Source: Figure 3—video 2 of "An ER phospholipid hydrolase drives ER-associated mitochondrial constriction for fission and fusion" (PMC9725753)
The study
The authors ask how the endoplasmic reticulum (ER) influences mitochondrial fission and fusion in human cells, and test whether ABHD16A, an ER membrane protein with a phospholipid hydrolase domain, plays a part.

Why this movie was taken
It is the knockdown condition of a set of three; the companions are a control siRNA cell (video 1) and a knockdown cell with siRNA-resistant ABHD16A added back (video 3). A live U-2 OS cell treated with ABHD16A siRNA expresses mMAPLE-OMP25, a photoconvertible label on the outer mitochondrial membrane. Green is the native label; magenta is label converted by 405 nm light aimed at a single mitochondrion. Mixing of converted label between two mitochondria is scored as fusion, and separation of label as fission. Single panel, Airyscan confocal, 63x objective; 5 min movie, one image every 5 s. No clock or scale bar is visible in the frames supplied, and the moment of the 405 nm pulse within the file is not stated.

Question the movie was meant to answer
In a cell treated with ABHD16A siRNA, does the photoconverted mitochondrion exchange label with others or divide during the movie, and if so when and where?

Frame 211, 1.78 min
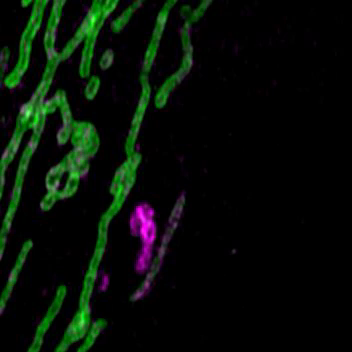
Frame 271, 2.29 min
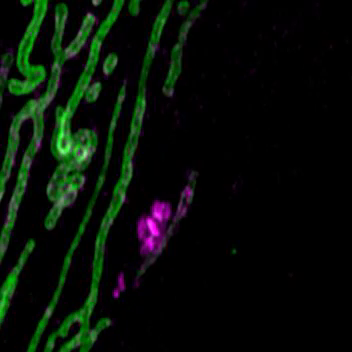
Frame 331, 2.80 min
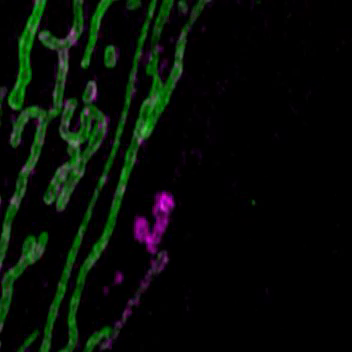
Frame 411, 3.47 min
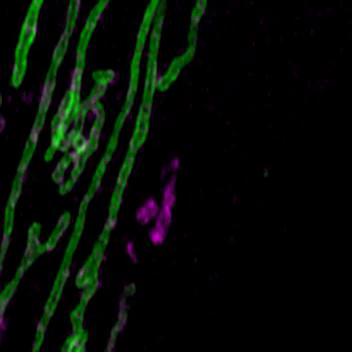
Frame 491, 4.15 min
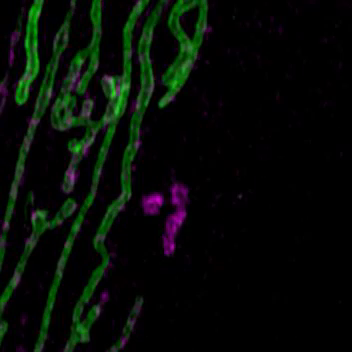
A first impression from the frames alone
A tubule tip enters the same U-shaped pocket of the coil more than once, leaving the pocket intact. Seen: at about 2.14-2.28 min the tubule's tip sits inside a U formed by the coil's arm, then withdraws by about 2.57-2.71 min, leaving an empty U. It comes back to the ring or U by about 3.0-3.57 min and its tip is distinct inside the U again at 3.71 min. Inference: the return to one place suggests a shared microtubule track or a persistent tether, such as an ER sheet or mitochondrial tethering proteins, with fusion repeatedly not completed. The arm keeping its U after the tip leaves argues against the tip merely pushing it into shape. Nested, non-fusing contacts like this would be missed by a label test that scores only exchange.

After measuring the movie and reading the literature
Mitochondrion tip slides in and out of loop
In one ABHD16A-knockdown cell the end of one mitochondrion slides to and fro along a nearly straight path, sits once for about 15 seconds in a bend of a neighbour without measurable label mixing, and on its second trip appears to cross that bend, so the bend looks more like an obstacle on its path than a lasting docking pocket.

What cannot be tested comes first. There is no z-stack and no marker for microtubules, ER or mitofusin, so neither a tether nor a track can be shown here. All that follows concerns one tip, one coil, in one cell.

The first reader saw a tubule tip enter a U-shaped pocket of a coiled mitochondrion, leave and come back, and suggested a persistent tether or shared track with fusion repeatedly not completed. The movement is real. The file holds 60 separate images, 5 s apart. The tip reaches the coil's arm at 115 s, is cupped in three images (125-135 s), and is apart by 160 s. The cup follows the tip's outline. In the middle image the tip's inside is no brighter than the free tubule, as expected if the arm lies around it; in the other two it is brighter in places, so partial overlap in height stays possible.

Two parts of the reading do not hold. First, the U was not a standing pocket. It was absent before the tip arrived, appeared between 120 and 125 s, and later closed, reopened and became triangular. Second, the returns are not to one point. Hand-placed tip positions lie on one line (98% of variance), but contacts fall on the ring's top, its right side, inside it and apparently beyond it. The crossing at 200-205 s is a single event in two images. The protruding end has lower red/green than any coil patch (0 of 50 and 0 of 42 as low). However, in the second image it is also lower than every shaft patch, and coil patches in neighbouring images reach lower values, so the identification is likely, not certain.

The simplest account is a tip shuttling on its own track with a flexible coil in the way. Extension and retraction of mitochondrial tubules on microtubules is established (PMC7478960). The first reader's 'shared track' option is compatible with this; the persistent tether and intact pocket are what lose support.

Fusion was not completed in the first visit: the two mitochondria keep different label ratios, by a measure that catches the fusion in the control movie but only weakly the one in the rescue movie. After 210 s it is inconclusive. One observation favours short adhesion: the arm's free end moved with the withdrawing tip. Entanglement could do the same.

A mitochondrial end held in a hook also occurs in the control cell, so nothing here can be assigned to ABHD16A loss. The paper's passages and Figures 2, 3, 8 and 3-supplement 1 do not show the event. Exchange scoring would ignore such contacts, but their frequency was not measured.

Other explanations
1) Persistent tether (ER sheet or mitofusin) recalling the tip to one site: about 0.07. Against: full separation at 160-170 s with the tip more than 3 um back along its axis, and contacts at different parts of the ring. For: repeated returns. An elastic or long tether is untested.
2) Brief outer-membrane docking in visit 1 with fusion not completed (can coexist with the best account): about 0.15. For: cup in 3 images, arm end carried with the tip, no label exchange. Against: one event, no marker, and friction or entanglement would look alike.
3) Overlap at different heights throughout, including visit 1: about 0.2. For: apparent crossing in the second series; raised lumen in images 25 and 27. Against: cup outline follows the tip and lumen is not raised in image 26.
4) The protrusion at 200-205 s is a coil branch or the arm's own end, so nothing crossed: about 0.15. For: only 2 images; two tubules side by side by image 42. Against: absent in images 39 and 42, colour unlike the coil in both images.
5) Fusion completed in visit 1: below 0.05. Fusion after 210 s: cannot tell (shaft 0.19-0.41).
6) Repeated-frame artefact: excluded; the visits span separate images.

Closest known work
Nearest opened: PMC7478960: mitochondrial tubules rapidly extended and retracted by KIF5B on microtubules, at ER contacts, some then fusing. Same: tip that extends and retracts. Differs: thin tubules; no cupping by a neighbour. Left as new: one cupped contact and withdrawal in a knockdown cell.
PMC10215794 (opened): review of extensions and retractions; same kind, no nested contact.
PMC4929004 (opened): isolated yeast mitochondria form extended docked contact before fusion; in vitro, nm scale.
PMC3359327 (opened): paired fusion-fission (kiss-and-run) in HeLa and MEF; there contact counts as fusion.
PMC3486901 (opened): tip-to-side reactions; warns that confocal overlay gives false branch points.
PMC9568670 (search abstract only): mutant mitofusin tethers without fusion.
PMC9725753 (source, opened): fewer tip-to-middle fusions in knockdown; failed contacts not found.

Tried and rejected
Return to a fixed point: rejected; stopping points spread over more than 1 um. 
Wall and lumen profiles as a test of height: indecisive (clear in image 26, raised lumen in images 25 and 27). 
Small-patch red/green as an identity test: favours visitor in image 40, weaker in 41, because shaft patches there are 0.18-0.78 and coil patches in neighbouring images reach 0.05-0.10. 
Label exchange after 210 s: inconclusive. Video 3 as a second positive control: only a weak rise (0.44-0.53 to 0.60-0.63), so small exchange would be missed. 
Kymograph as an independent check on hand-placed tips: agrees outside the coil, cannot separate tip from coil where they overlap. 
Searches for wrapped or cup-shaped and inter-mitochondrial contacts found nothing closer; this is no proof of absence.

